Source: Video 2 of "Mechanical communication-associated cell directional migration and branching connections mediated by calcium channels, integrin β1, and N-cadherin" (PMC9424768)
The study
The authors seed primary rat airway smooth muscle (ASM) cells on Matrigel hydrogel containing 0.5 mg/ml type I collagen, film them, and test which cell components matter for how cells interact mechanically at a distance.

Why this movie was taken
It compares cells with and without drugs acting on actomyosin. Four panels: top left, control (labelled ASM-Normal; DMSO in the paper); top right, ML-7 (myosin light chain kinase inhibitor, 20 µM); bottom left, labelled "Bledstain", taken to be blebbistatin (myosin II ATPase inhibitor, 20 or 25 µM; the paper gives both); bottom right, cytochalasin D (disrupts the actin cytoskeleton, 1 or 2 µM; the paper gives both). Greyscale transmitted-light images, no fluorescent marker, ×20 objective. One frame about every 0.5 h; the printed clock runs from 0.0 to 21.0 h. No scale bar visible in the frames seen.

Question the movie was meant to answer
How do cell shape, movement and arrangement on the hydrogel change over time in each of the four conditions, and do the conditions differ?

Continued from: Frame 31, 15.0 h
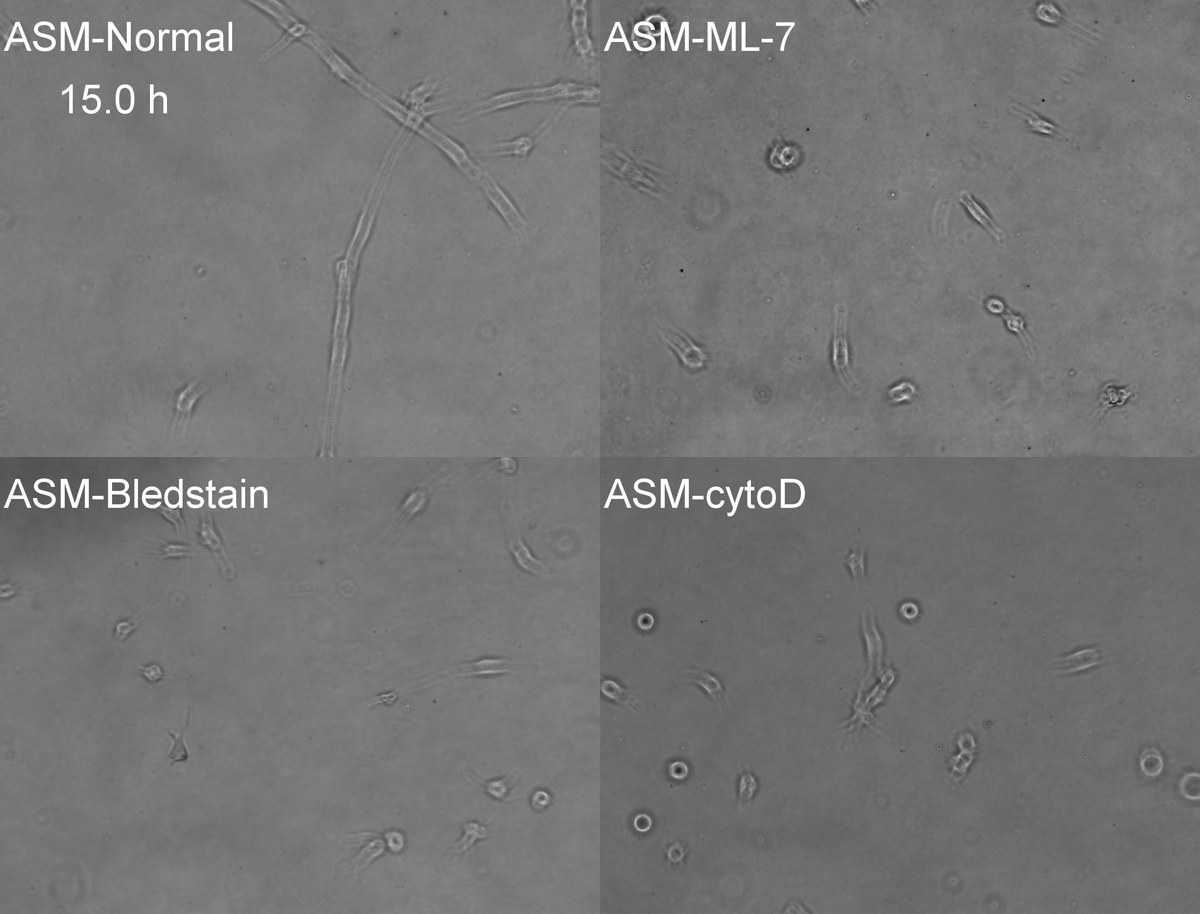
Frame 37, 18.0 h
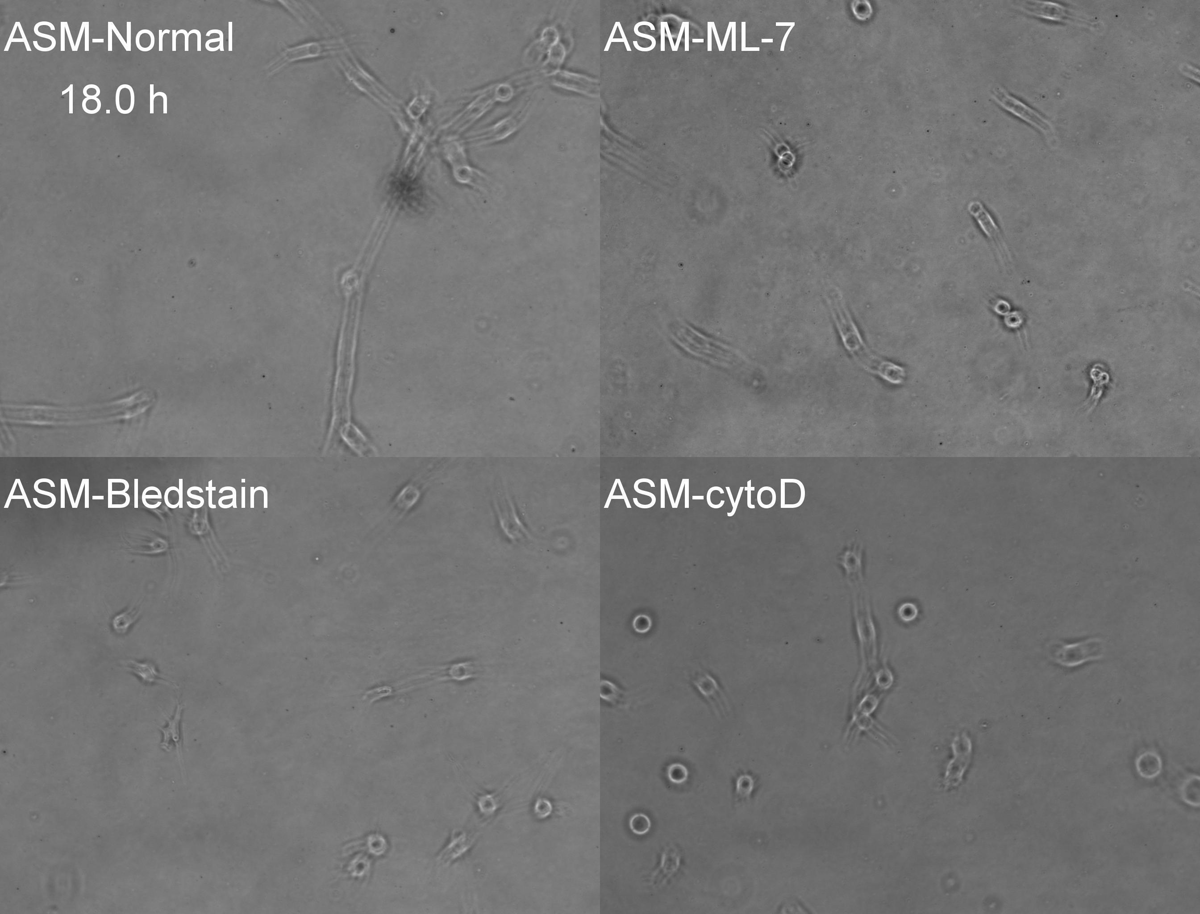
Control cells are drawing their network in toward the junction while still recruiting. Flank spindles close in on it from 15.5 h, and the free arm across the junction shortens steadily, from about ten cell diameters at 15.0 h to about seven at 16.5 h and four at 17.5 h, ending as a stubby cell with a rounded body. Its outer adhesions probably slipped under actomyosin tension, so the cord I called consolidated was only partly stable. A dark mass several cells in area appears at 15.5 h over the link to the chain, probably settled debris or loose dead cells; the link persists beneath it. Elsewhere, a cord entering from 15.5 h meets the solitary cell end to end by 18.0 h. Facing approach fits matrix guidance, though unseen processes could explain it.

Under ML-7, one spindle's curved process reaches an oval neighbour by 16.0 h and their bodies then draw closer, while the bridged pair is now two rounded, touching cells. Under blebbistatin, the spindle and small spiky cell become bridged across about six cell diameters. The cytochalasin D chain gains the cell above it, and one small isolated cell puts out several processes from 16.0 h, while round cells stay put. Single links can thus be long under drug, but the chains remain small.

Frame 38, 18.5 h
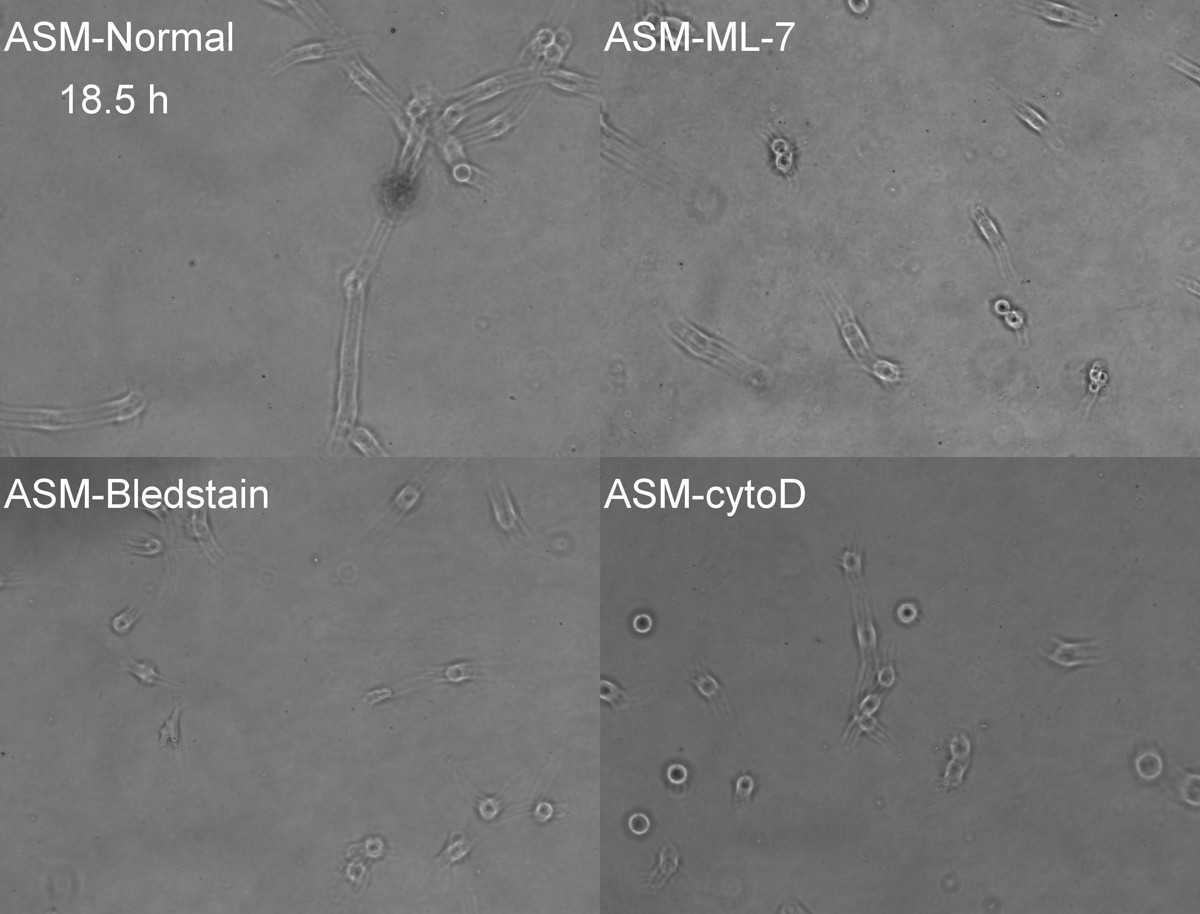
Control cells are holding their network together while reshaping the junction. On the flank arm one rounded body flattens into the arm as another rounds up at its inner end, while the stubby neighbouring cell rounds further. Cells probably slide along one another under actomyosin tension, and weakly anchored ones round up. The long link below persists with little visible shortening, so pulling and anchorage may be nearly balanced.

Under ML-7, the recently joined pair draws its bodies closer, the upper cell moving toward its partner and trailing thin processes. This suggests that residual contractility, or a myosin-independent pull, still works across a contact. One compact clump opens into two stacked lobes.

Under blebbistatin, the bridge holds, while two touching cells lower in the field, both now rounded, part very slightly and stay linked by a strand. Under cytochalasin D, an oval cell narrows and gains points, while its chain and isolated round cells barely change. Drugged assemblies remain small.

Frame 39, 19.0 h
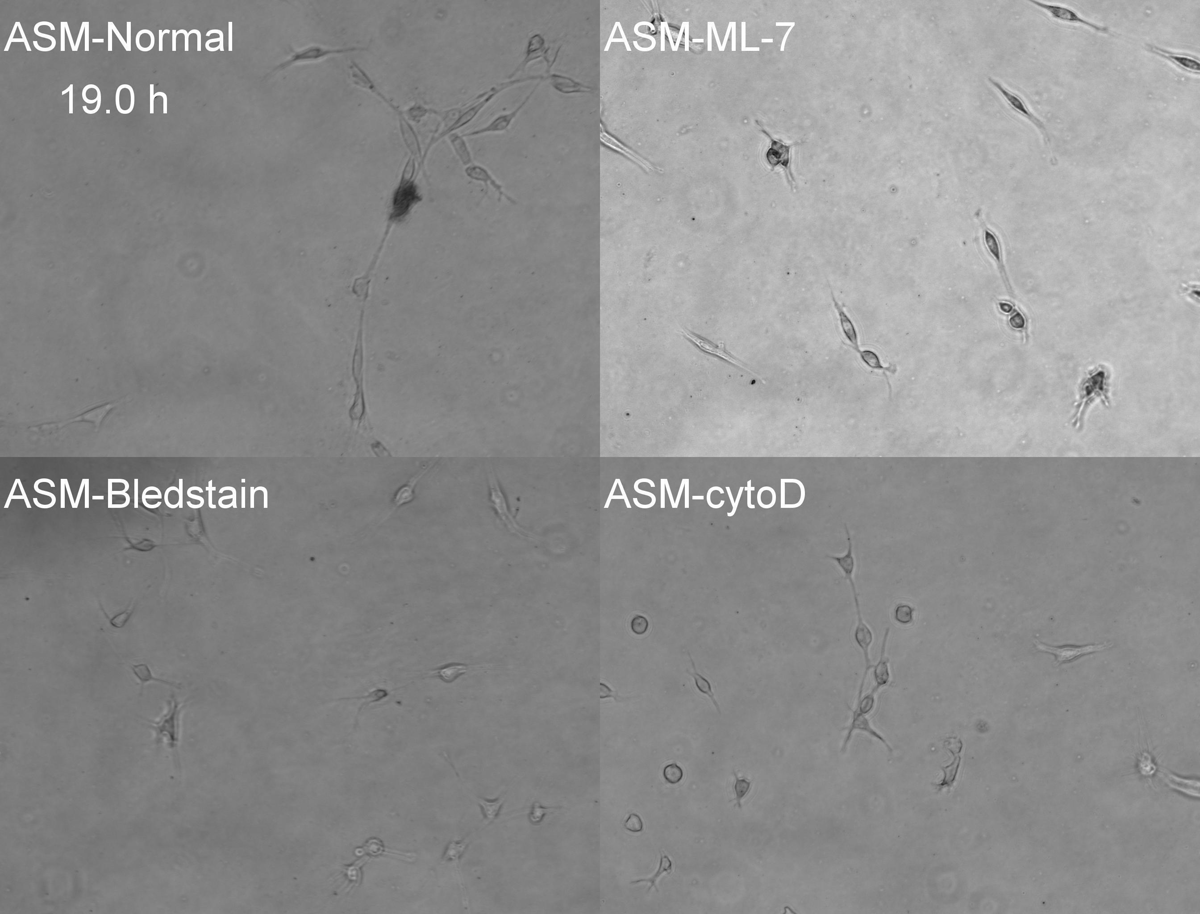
Control cells keep their network, seen here as separate spindle bodies joined by fine processes rather than a fused cord. Sharper focus in all four fields reveals this, so thinner outlines are not evidence of thinning. A nearly straight strand still runs down to the next chain cell from under the dark mass, consistent with anchored, myosin-tensed links. The rounded stubby cell beside the junction is now oval with fine points, so it remains attached and can repolarise.

Under ML-7, a spindle's process now reaches the two-cell clump below it, forming a three-body chain. It already pointed that way, so it may have extended the last short distance or been hidden by blur. Two other clumps show pointed or forked processes, suggesting protrusion with limited inward pull.

Under blebbistatin, the bridge is reduced to a faint strand, while two cells farther over nearly meet through thin processes. The cytochalasin D chain proves to be five cells with slender processes, and a small isolated cell carries a branched one. That cell had blurred processes for some hours, so the sharper view does not mean cells have just sprouted. At least two others stay round.

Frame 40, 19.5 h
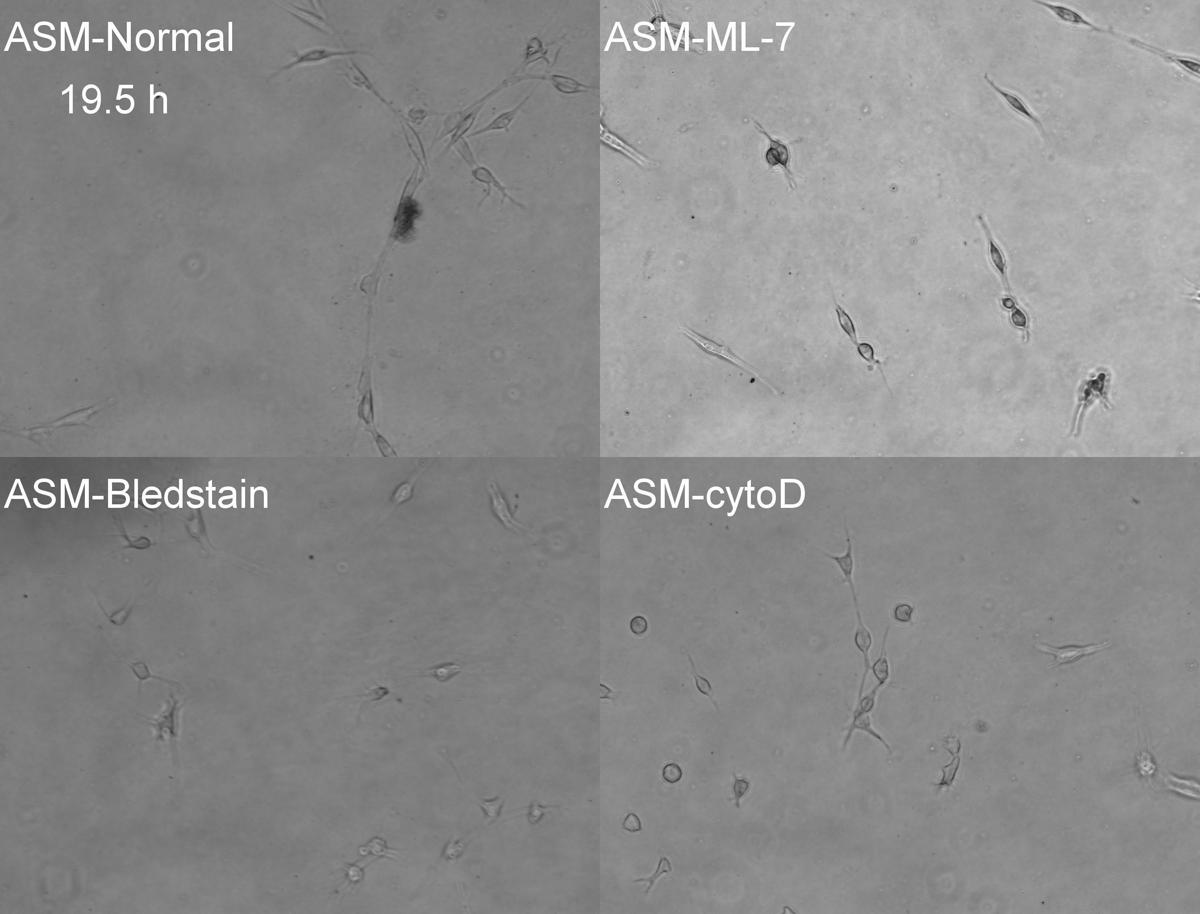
Control cells are rearranging within their network while it extends at both ends. In the lower chain, the upper spindle slides away from the junction onto its neighbour, roughly doubling the thin strand above it, and the cell beyond now meets the pair end to end. At the other end, spindles newly in view at the field edge line up with the upper arm and look continuous with it. Sliding along a shared strand would fit cells exchanging anchorage under actomyosin tension. The dark mass over the link shifts toward the lower chain without carrying the cells with it, so it probably bears no load.

Under ML-7, two spindles already pointing at each other become bridged by a thin process. In the three-body chain, the spindle draws about a fifth closer to its clump, supporting real attachment and residual or myosin-independent pulling. The lower cell of another pair rounds but stays attached, so contact does not require spreading.

Blebbistatin cells change little, and the cytochalasin D chain and isolated round cells stay essentially in place.

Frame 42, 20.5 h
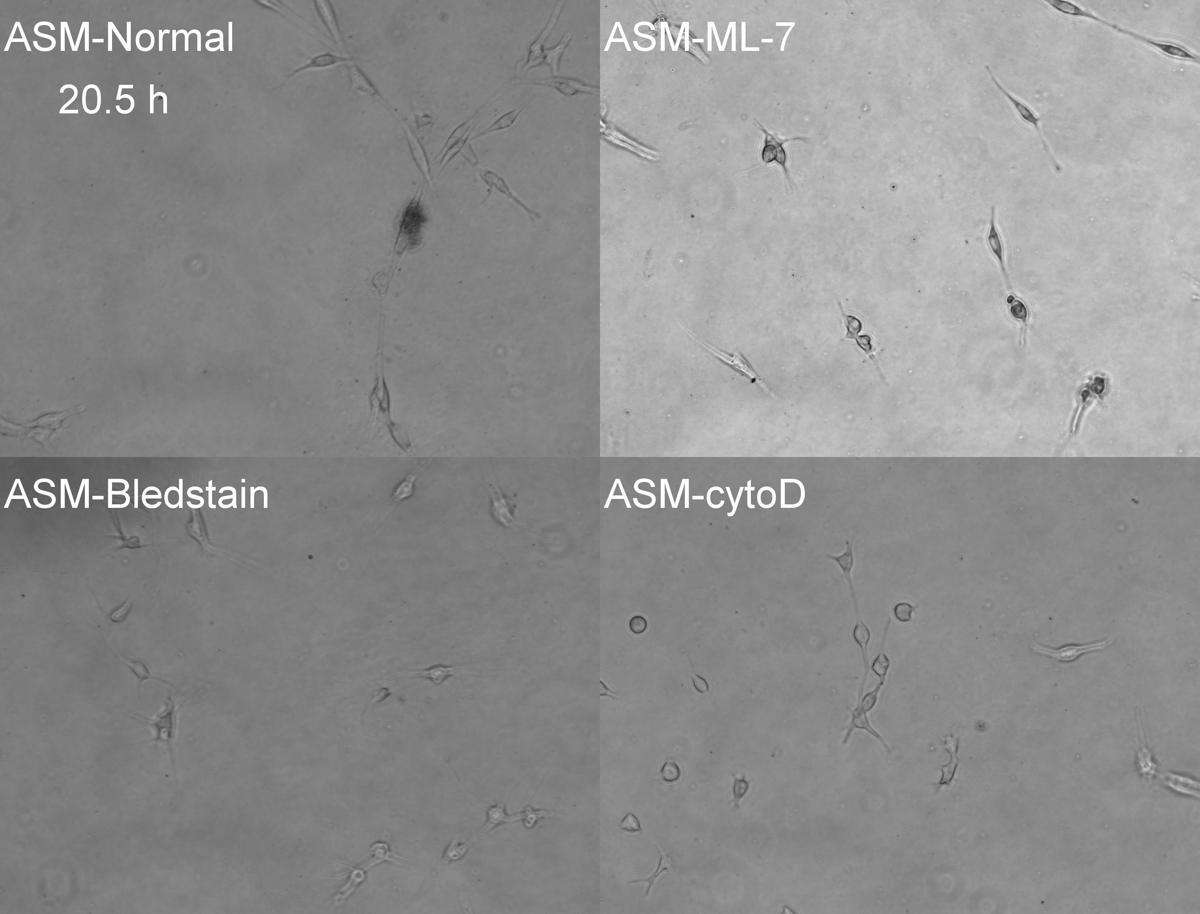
Control cells hold their network while redistributing within it. The two overlapping cells of the lower chain settle side by side by 20.0 h, the strand above them keeping its new length, so the pull along it seems balanced. Beside the junction the stubby cell becomes a slender spindle by 20.0 h, so a cell that rounded up can repolarise while attached. Flank cells align more closely, but their outward connection is only faintly traceable. The separate cord at the opposite edge draws back about three cell diameters, so joining does not fix cells in place.

Under ML-7, the lower spindle-and-round pair becomes two rounded, touching bodies, mostly by 20.0 h, now about one and a half cell diameters apart against five at 16.5 h: processes are withdrawn but adhesion persists. The three-body chain moves as a unit without shortening further; its small middle body shrinks to a dark bead, perhaps dying or tucked over its neighbour. A solitary spindle lengthens one process.

Blebbistatin cells now link locally: two neighbours draw together and join, and a third points toward them. Residual or myosin-independent pulling could suffice over this short gap. The cytochalasin D chain stays in place, though one round cell begins to show small points.

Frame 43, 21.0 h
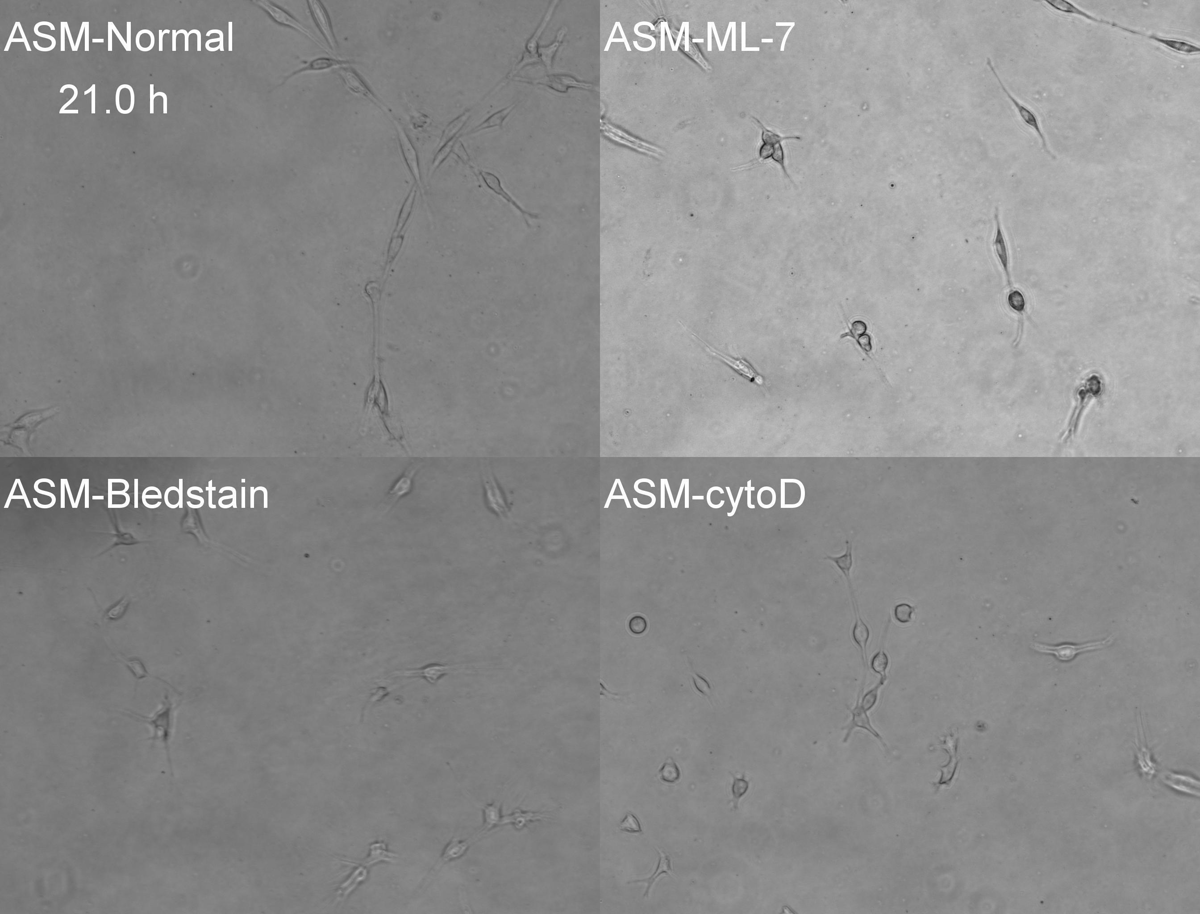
Control cells end the movie joined in a branching network. The dark mass is gone within half an hour, as loose debris or dead cells would be, and the spindles beneath it run end to end down to the lower chain, so the link never depended on it. The flank bundle is less secure: its inner tips end close to the junction without a clear join, and its outward connection is faint. The spindle beside it keeps a long process pointing away from the junction. The separate cord at the opposite edge has drawn back almost out of the field.

Under ML-7, the spindle now abuts the oval cell and the dark bead has vanished, perhaps shed, hidden or engulfed. The rounded pair packs more tightly. Blebbistatin and cytochalasin D cells barely change. Drugged cells thus retain polarity, joining and some pulling but build no comparable network, consistent with actomyosin supporting assembly of many cells. One field each, with matrix strain unseen, cannot prove mechanical guidance.

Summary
Airway smooth muscle cells grip this soft Matrigel-collagen matrix, protrude by actin assembly and presumably pull with myosin II. In other fibrous gels such traction strains collagen, so cells can influence neighbours they do not touch.

At 0.0 h nearly all cells were round and scattered. By 4.0 h control cells had formed a four-cell chain while early protrusions came and went. Between 6.0 and 11.5 h they polarised, recruited neighbours and joined end to end. Two assemblies, extending processes from both sides, joined at 12.0 to 12.5 h, and the main link lasted to 21.0 h while cells slid, rounded and re-extended.

Blebbistatin cells protruded early; they joined in small groups, though one link spanned about six cell diameters. ML-7 cells stayed compact until about 9.5 h, then became spindles and small groups that still drew together. Under cytochalasin D one chain grew to five cells, some isolated cells branched, and others stayed round.

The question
The movie answers the question partly. The conditions differ: control cells go from scattered and round (0.0 h) through aligned spindles (9.5 h) to a branched network (18.0 and 21.0 h). Drugged cells elongate and form contacts but remain in small groups. Cytochalasin D cells mostly travel little, although their chain at 21.0 h is among the largest drugged assemblies. The difference lies more in how many cells join than in how far one process can reach. Actomyosin therefore probably supports multicellular assembly, but none of the drugs abolishes polarity or joining.

Mechanical signalling is not shown directly. There is one field per drug, starting positions differ, collagen strain is unseen, fine processes may be unresolved, and drug activity is not measured. Control pace also varies: in another movie of this study untreated cells were branched by 7.0 h.

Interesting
First, blebbistatin cells extended processes by 3.5 to 4.5 h, while ML-7 cells stayed compact for hours longer, yet one ML-7 pair later drew from about five cell diameters apart to one and a half. Blocking the motor may release protrusion, whereas ML-7 may leave other kinases active: in cultured human arterial smooth muscle, 20 µM ML-7 did not lower light-chain phosphorylation [PMC6910671]. Blebbistatin can also precipitate slowly above about 10 µM, lowering its dose over hours [PMC4886532]. I am moderately sure of the timing and unsure of the cause. Phospho-light-chain measurements through the movie and a light-chain kinase knockdown would test it.

Second, a cytochalasin D cell sent a strand about three cell diameters long by 9.0 h, and a chain grew from it. Isolated cells also branched, one from 16.0 h. Others look newly branched at 19.0 h only because focus sharpened. Drug loss, partial actin disruption or microtubule-supported extension could explain the processes. Replenishing the drug, imaging actin and microtubules, and adding nocodazole would separate these.

Third, the control network kept its main link while its cells moved, and one arm shortened steadily from about ten to four cell diameters between 15.0 and 17.5 h. Tension may draw an arm in as its outer adhesions slip. I am fairly sure of the shortening and guessing about tension. Laser-cutting a link while tracking gel beads and collagen would test it.

